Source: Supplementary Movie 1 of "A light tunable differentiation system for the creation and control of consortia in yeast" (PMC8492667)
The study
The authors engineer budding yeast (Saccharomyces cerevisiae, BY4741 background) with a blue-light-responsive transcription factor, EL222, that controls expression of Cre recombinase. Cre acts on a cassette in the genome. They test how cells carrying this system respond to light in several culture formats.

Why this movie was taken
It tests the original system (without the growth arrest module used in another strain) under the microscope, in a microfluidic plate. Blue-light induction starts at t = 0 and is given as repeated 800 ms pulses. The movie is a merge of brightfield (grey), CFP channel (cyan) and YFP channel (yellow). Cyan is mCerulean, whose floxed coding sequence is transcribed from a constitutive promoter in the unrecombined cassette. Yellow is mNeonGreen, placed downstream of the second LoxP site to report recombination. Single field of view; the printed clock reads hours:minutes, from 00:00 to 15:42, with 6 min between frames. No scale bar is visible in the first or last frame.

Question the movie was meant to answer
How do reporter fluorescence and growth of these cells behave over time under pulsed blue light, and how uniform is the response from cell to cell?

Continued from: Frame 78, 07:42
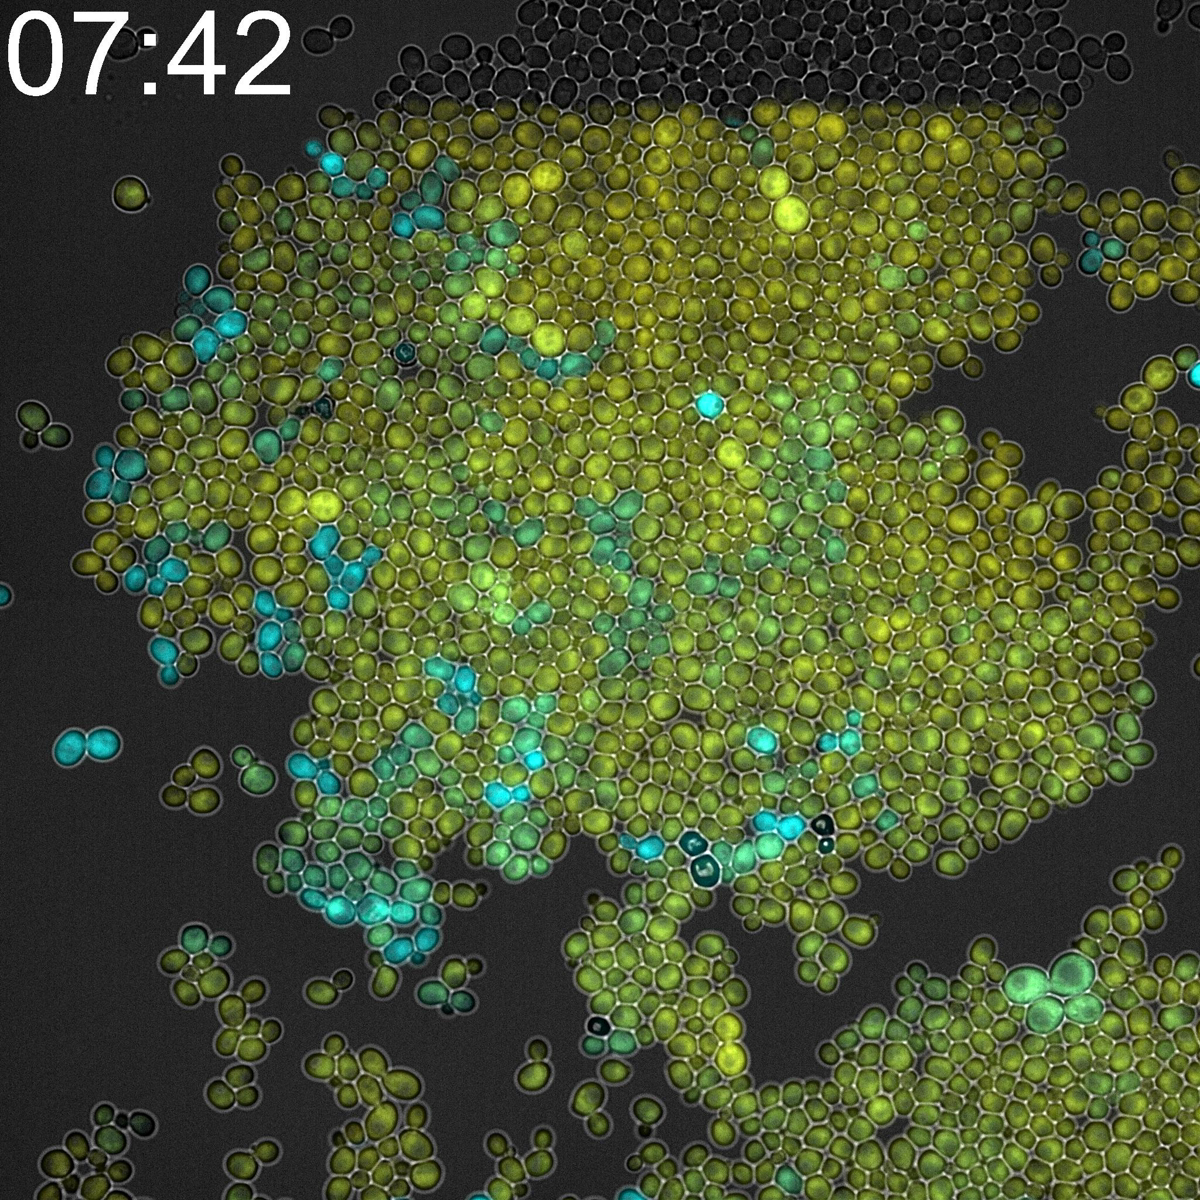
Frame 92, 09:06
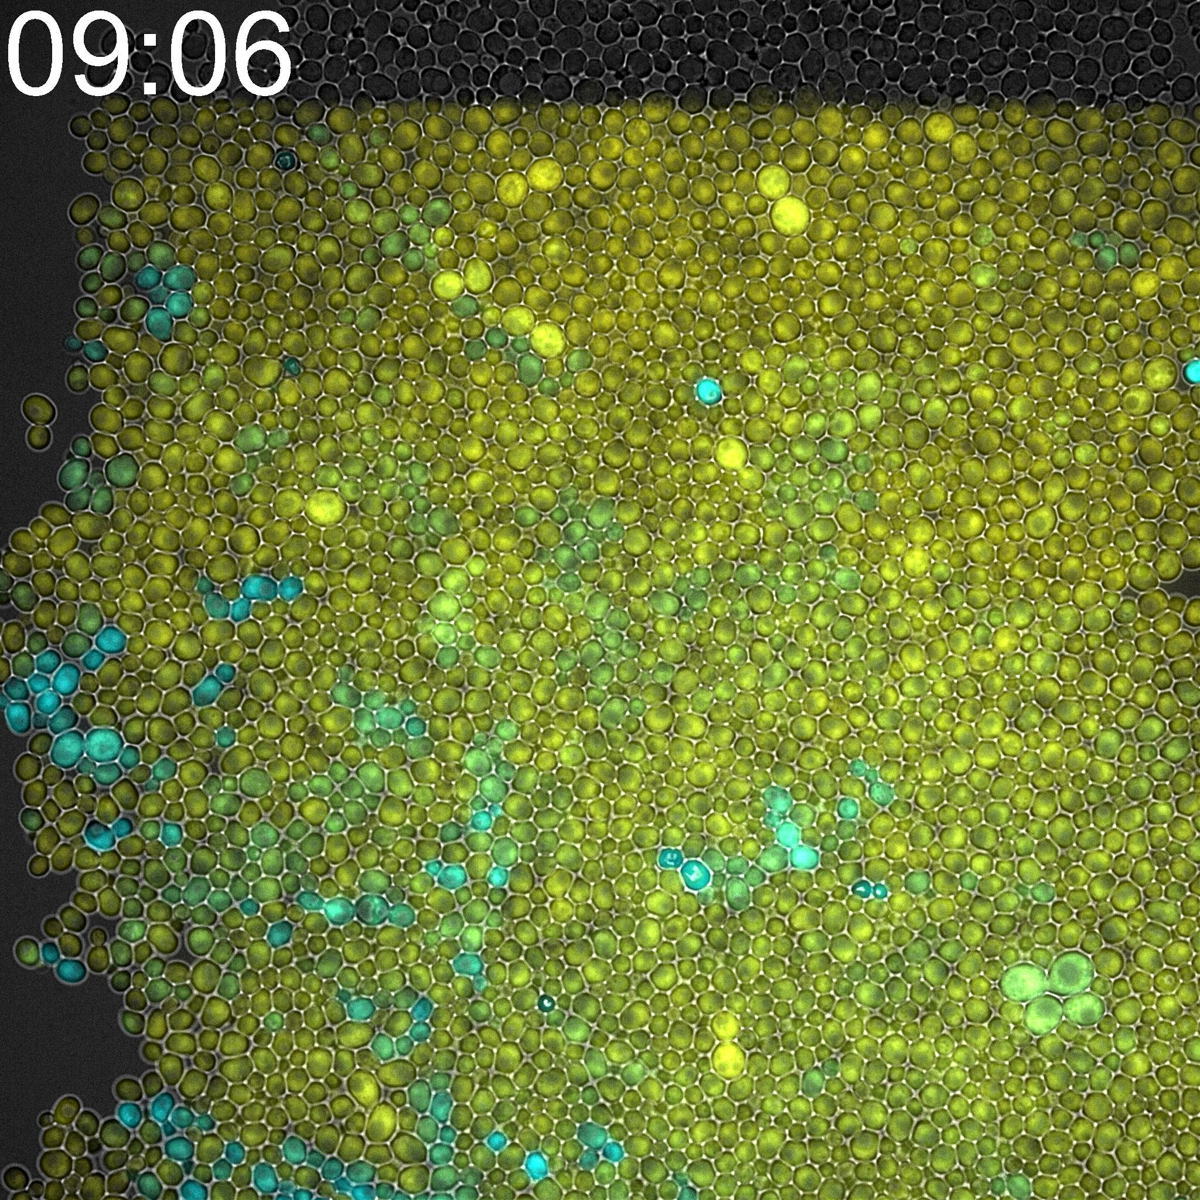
Proliferation has turned the population into one almost confluent sheet: gaps on the far side from the free margin had nearly all closed by about 08:54, and the cells keep pushing toward that margin. The most enlarged cells barely move while ordinary cells stream past, probably because they are wedged between the chamber floor and ceiling.

mNeonGreen dominates still further as inherited mCerulean thins out; one large mixed patch near the margin fades visibly. mCerulean-rich groups persist, but growth shears them into strings, and some have been carried in from beyond the field, so patch shape no longer reports ancestry reliably. The isolated mCerulean pair has enlarged without visible rebudding, and mNeonGreen became detectable in both its cells from about 08:18 to 08:36, while open medium still bordered it. It is therefore probably a late converter; some later YFP-channel signal may come from the sheet that has since engulfed it. The bright single cell also remains undivided. The swollen group shifts further toward mNeonGreen with no clear new divisions.

The dead-looking pair continues to gain CFP-channel signal, and another such cell has gained it too. They are unlikely to be making mCerulean, so this is perhaps autofluorescence.

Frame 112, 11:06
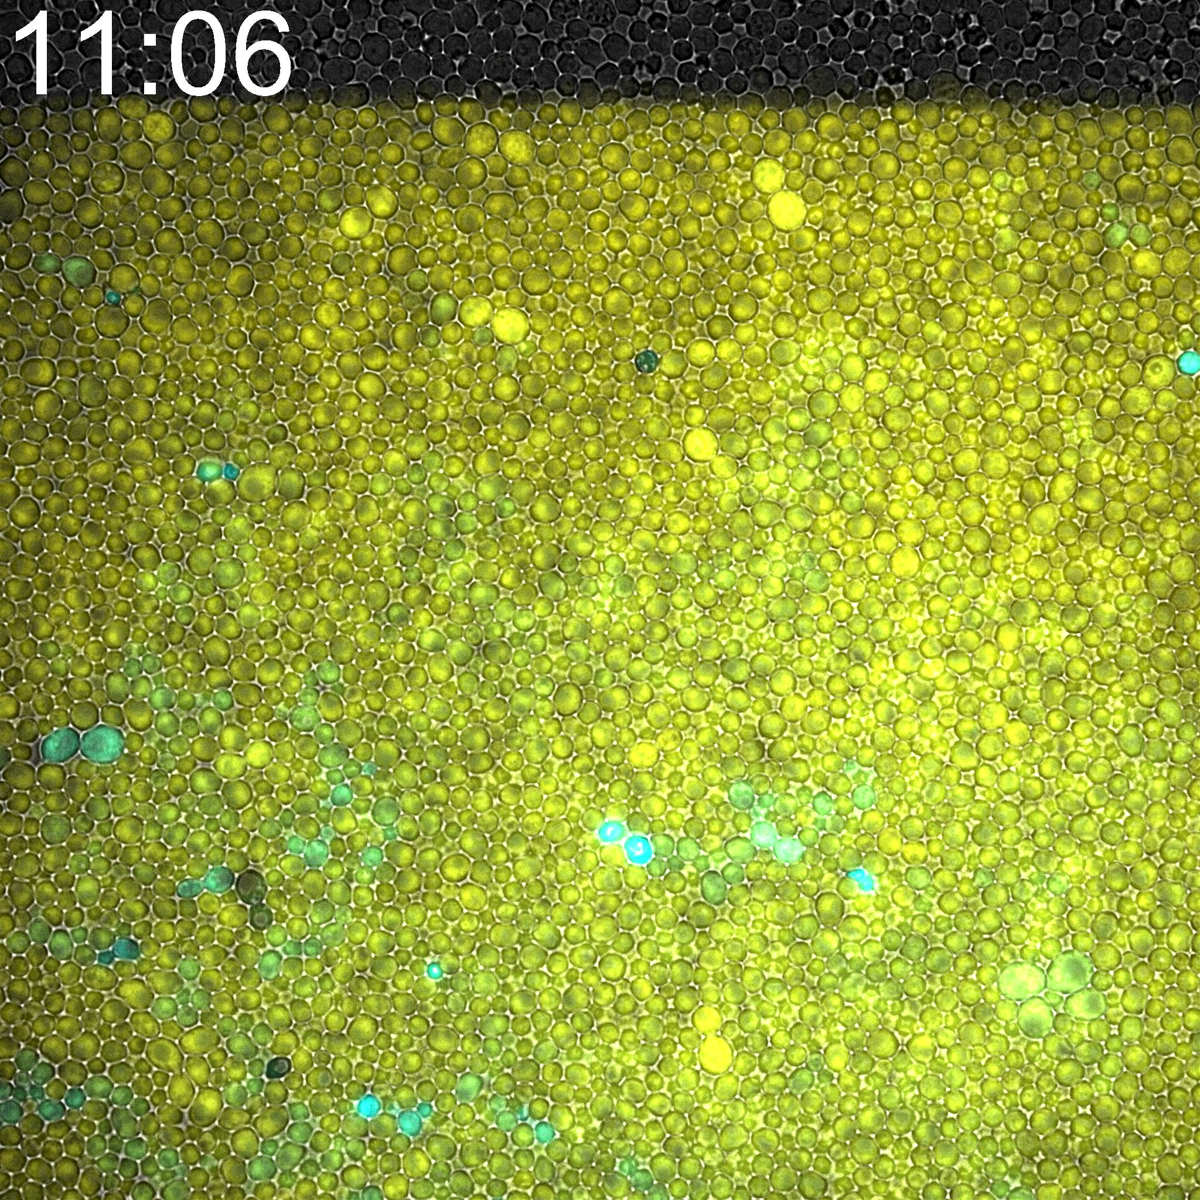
The sheet keeps proliferating after running out of free space in view: cells fill the last margin by about 10:06 yet still drift that way, so growth is now exporting cells from the field. The mCerulean-rich minority shrinks sharply, but for two reasons: many margin cells were pushed out of view, while mixed strings inside the sheet faded toward mNeonGreen, as expected from dilution. The remaining fraction therefore no longer measures switching efficiency directly.

The enlarged mCerulean pair keeps gaining YFP-channel signal, consistent with late conversion, although light from the crowded mNeonGreen cells around it now contributes. The swollen four-cell group remains undivided.

Several cells abruptly or gradually lose reporter, probably by dying and leaking protein. The bright single mCerulean cell fades over about an hour from about 10:00 to a dark remnant, and cells in one mixed string darken by 10:24. Two cells beside a bright mNeonGreen cell, dark by 09:24, later gain CFP-channel signal. That sequence strengthens the autofluorescence explanation, so bright CFP-channel signal alone no longer identifies unrecombined cells.

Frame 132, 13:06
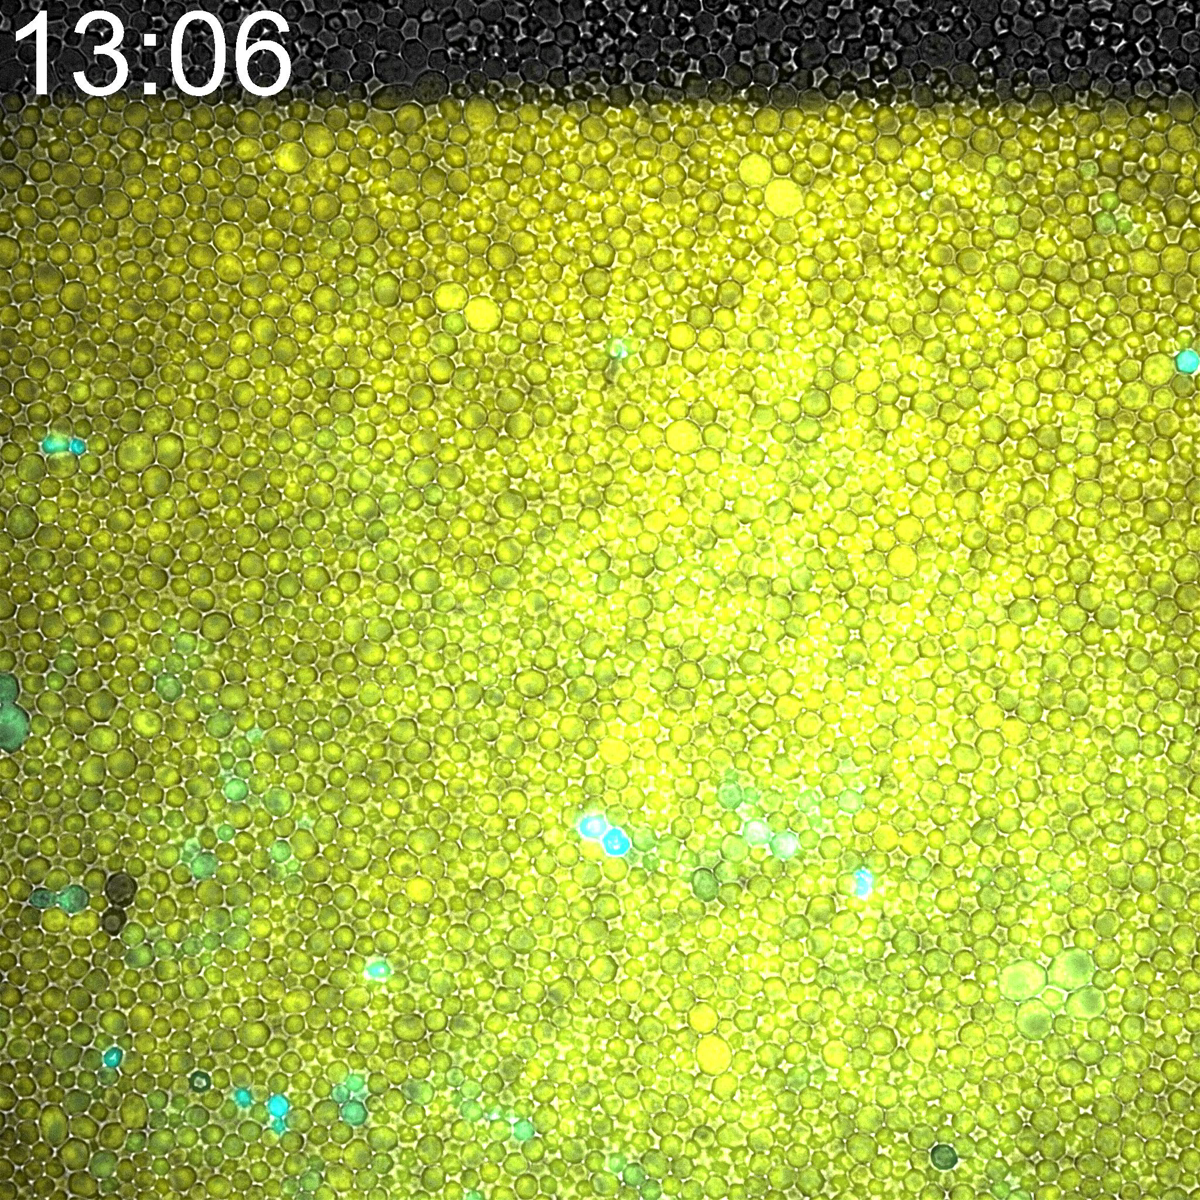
The sheet is still growing in a completely filled field, so new cells displace their neighbours toward the old free margin. Cells on the opposite side barely move, while displacement increases toward that margin, as expected when growth adds up along the path. The streaming slows, however: from about 11:30 cells in the margin half move outward at roughly half to two-thirds of their speed an hour earlier, then lurch forward briefly from about 12:54. Proliferation may be slowing, or new cells may be piling into overlapping layers until pressure is released by slippage; the movie does not separate these.

Mixed cells inside the sheet fade further in mCerulean, consistent with dilution after late excision. mNeonGreen strengthens, most in the centre; tighter packing or cell overlap may contribute, so this is not purely higher expression per cell.

One enlarged mCerulean-rich cell starts a bud by 11:48 and extends it through 12:24 before the pair is carried out of view, so its division block was temporary. The swollen four-cell group remains undivided.

New dark cells appear by 12:06 and 12:48, probably deaths. An earlier dark remnant becomes bright in the CFP channel by 13:06, further supporting autofluorescence over mCerulean synthesis, whereas the dark adjacent pair has not brightened.

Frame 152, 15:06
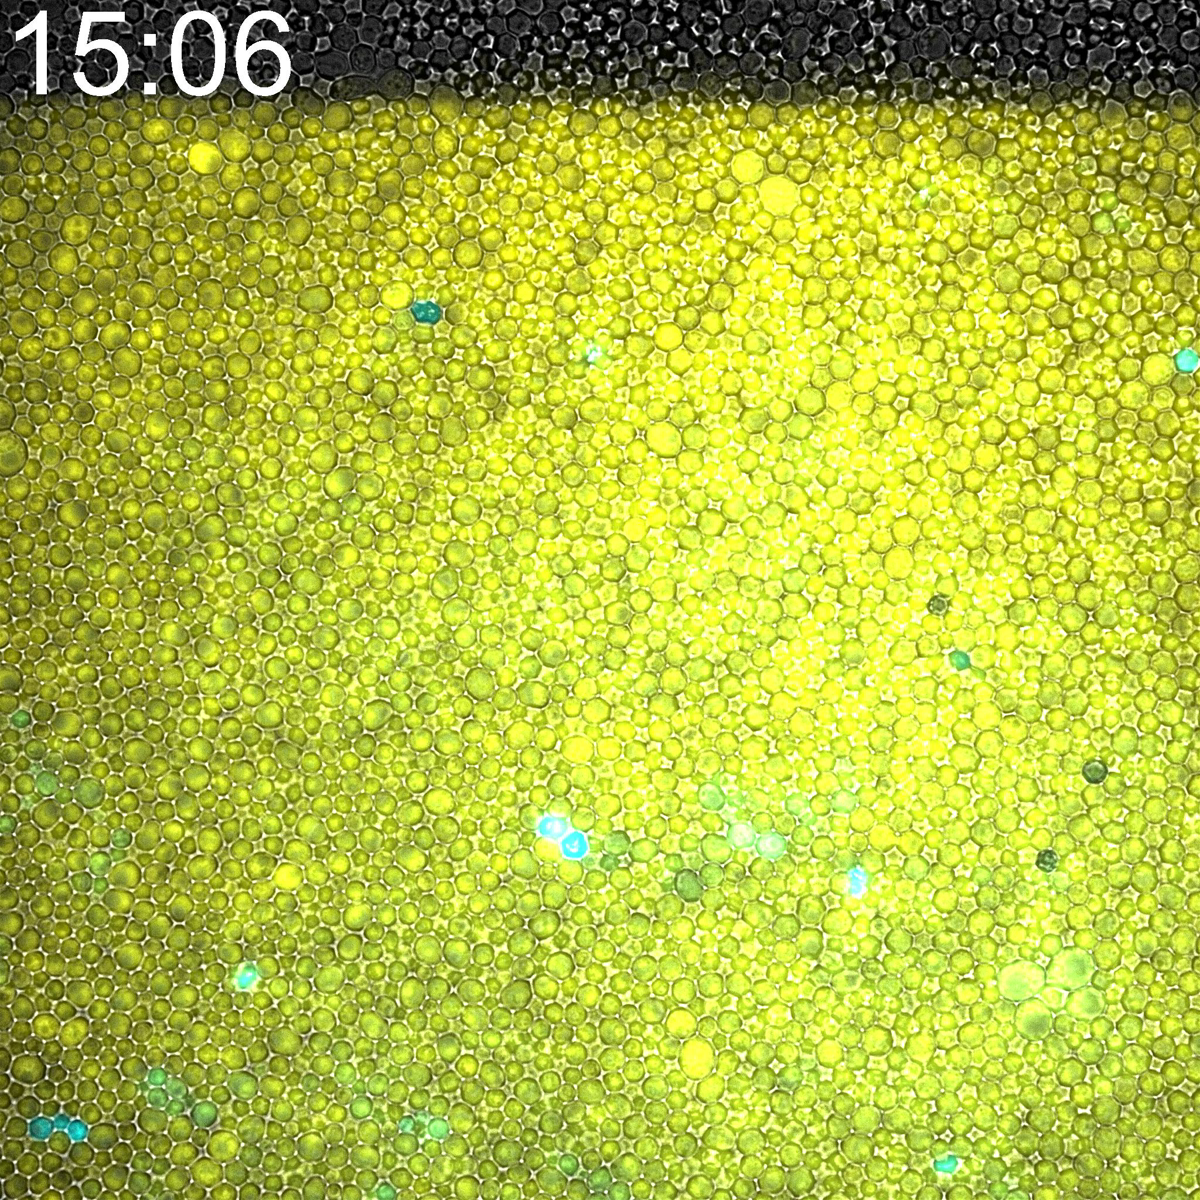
The population is now overwhelmingly mNeonGreen-positive and still growing: cells spread apart as they stream toward the old free margin, while those on the far side barely move. The streaming stays slow until about 13:50, then picks up again, so the earlier slowdown was not a lasting stop in growth. The mixed string nearest that margin fades further toward mNeonGreen and is partly carried out of view, so both dilution and export keep shrinking the mCerulean-containing minority. One small mCerulean-rich group near the margin goes from two cells to an apparent trio by about 14:36, so a few cells seem to divide without visibly converting.

Death now claims fully recombined cells. One enlarged mNeonGreen-bright cell dims in steps from about 13:42, is down to less than half by 14:06, then abruptly shrinks and darkens at 14:12, after which its CFP-channel signal climbs steadily. Because this cell looked almost purely mNeonGreen-positive, it gives the best evidence yet that this signal is autofluorescence in dying cells. A neighbouring bright cell keeps its mNeonGreen. Other cells darken separately between 14:06 and 15:06, and one of them also brightens in the CFP channel. Crowding, nutrient limitation or light stress could contribute, but the movie cannot distinguish them.

The swollen four-cell group remains intact and undivided. The dark adjacent pair leaves view without brightening, so remnants differ in this response or its timing.

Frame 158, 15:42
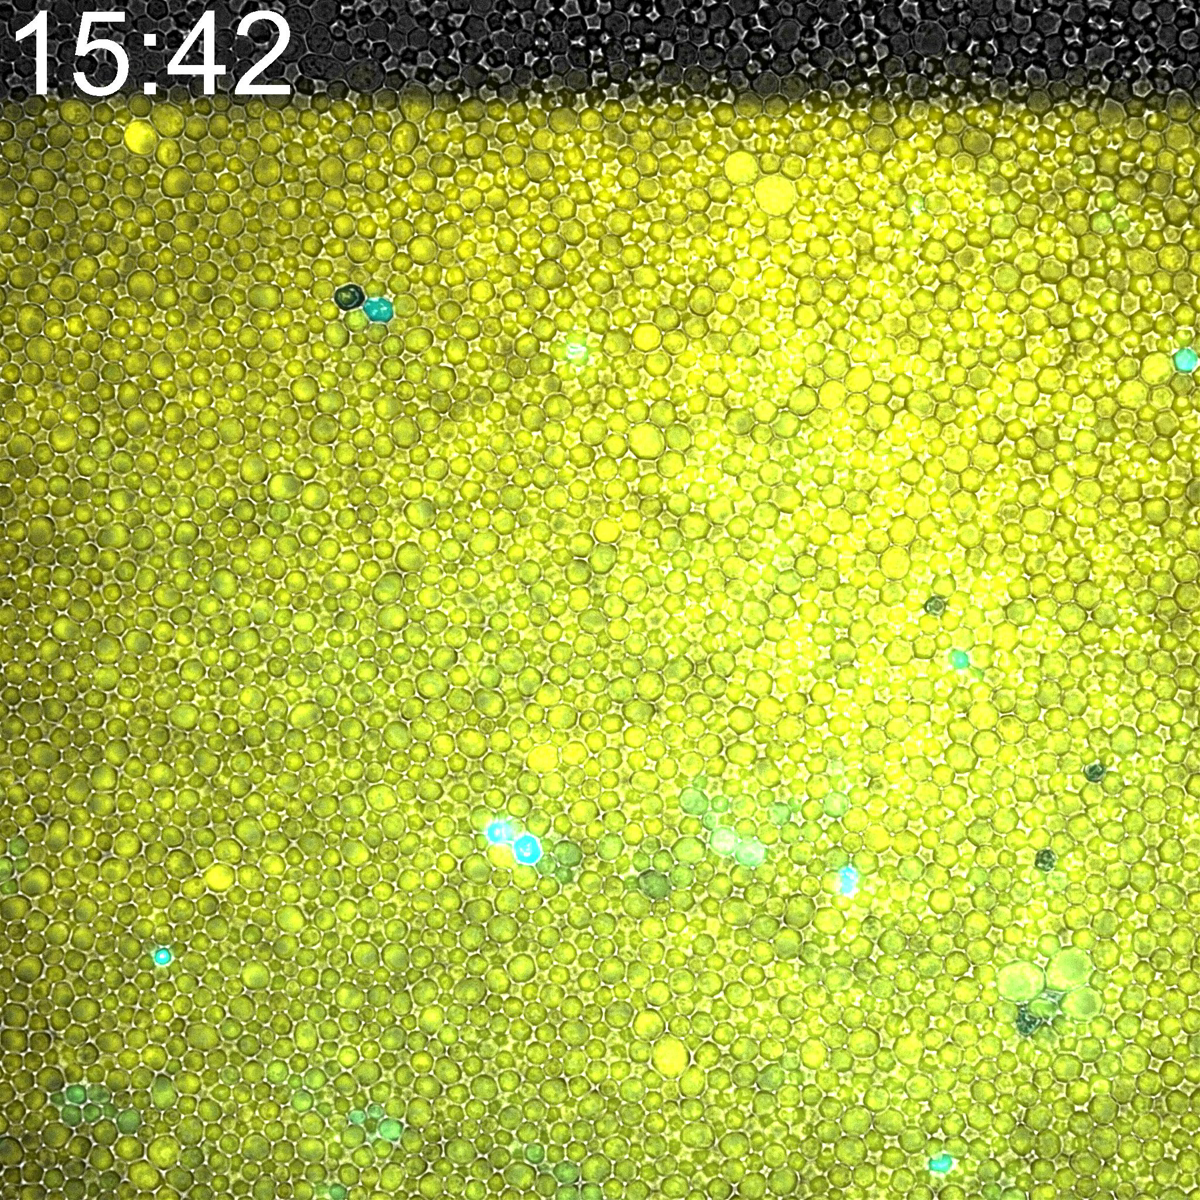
Enlarged, fully grown cells are now dying abruptly, while the rest of the sheet keeps growing. The swollen four-cell group is no longer intact: one member suddenly loses at least half its mNeonGreen signal between 15:06 and 15:12, then shrinks and becomes irregular by 15:42, while its three partners keep theirs. Separately, a bright mNeonGreen cell touching a remnant loses about two-thirds of its signal between 15:12 and 15:18 and then contracts, without clear CFP-channel brightening yet. Loss within one 6 min interval is too fast for dilution and leaves neighbours unaffected. The membrane probably failed, letting soluble protein leak out, although rapid acidification could also quench mNeonGreen. Contact with the remnant may be coincidence.

Cells still stream toward the old free margin, carrying a CFP-bright trio out of view, so proliferation continues to the end. Nearly all visible cells are mNeonGreen-positive, with only a few mixed groups left. One round cell at the field's far edge has stayed bright in the CFP channel for some 12 hours without visible division or clear conversion, so a rare non-dividing cell may never have switched. Conversion was thus asynchronous but eventually almost complete in view, although export and dim illumination along one edge prevent a true efficiency count.

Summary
In these yeast, light-activated EL222 is designed to drive Cre, which excises floxed mCerulean and lets mNeonGreen be expressed permanently in that cell and its descendants. At 00:00 nearly all visible cells held mCerulean, with no detectable mNeonGreen. The first faint mNeonGreen appeared at about 01:36, a lag that probably covers making Cre, excision and reporter build-up. By 03:36 many cells held both proteins, because old mCerulean outlasts its gene. By 05:42 mNeonGreen dominated most cells as growth diluted mCerulean. Late converters followed between about 06:24 and 07:42, and a few later still, including a pair that began after 08:00. Budding continued throughout: colonies merged by 07:42, filled the last margin by about 10:06, then pushed cells out of view, with a temporary slowing of the outflow between about 11:30 and 13:50. By 15:42 nearly every visible cell within the well-illuminated area was mNeonGreen-positive. A few cells stayed enlarged and undivided for hours, and scattered cells abruptly lost their reporter, probably by dying.

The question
The movie answers this partly. Reporter timing is clear: mCerulean only at 00:00, mixed states at 03:42, mNeonGreen dominance at 07:42 and near-complete conversion in view at 13:06 and 15:42. The response was asynchronous by hours, then converged. Growth persisted in switched and unswitched cells, shown by the filling field and continued outward streaming, so neither pulses nor excision halted it. Whether they slowed it cannot be judged without unlit or Cre-free controls, which would also show that switching needs light; in other work, strong light slowed growth of EL222 yeast (PMC10300134). Export, inflow, poor illumination along one edge and CFP-channel signal in dead cells prevent a true efficiency. Crowding, cell overlap and display saturation also make late brightness unreliable per cell.

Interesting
1. A swollen, mCerulean-bright pair began gaining mNeonGreen between 04:24 and 04:48, more than an hour before it rebudded at about 06:06. Conversion therefore probably does not require a new division, and a delayed cell cycle may explain the brightness. Moderately sure: one lineage. Test: arrest cells with nocodazole, illuminate, and follow excision by PCR.

2. Dying cells change the two channels differently. One pair lost mNeonGreen within about 18 min from 05:18, while CFP-channel signal in at least one of its cells fell for over an hour and then rose from about 07:24; a converted cell that collapsed at 14:12 brightened in the CFP channel over the next hour. Acidification may quench the more pH-sensitive mNeonGreen before protein leaks (PMC6381139), and the later rise is probably autofluorescence, which would inflate counts of unrecombined cells. Fairly sure of the late rise, unsure of its cause. Test: propidium iodide and a pH sensor, plus a strain without fluorescent proteins and spectral imaging.

3. mCerulean-rich cells often lay in contiguous patches, some converting hours late. Sisters may inherit a slow-switching state, such as low EL222, or simply dilute mCerulean from one late excision. Unsure, because drift and inflow mix lineages. Test: track lineages in mother-machine or single-cell traps with tagged EL222, comparing switching times between sisters and unrelated cells.

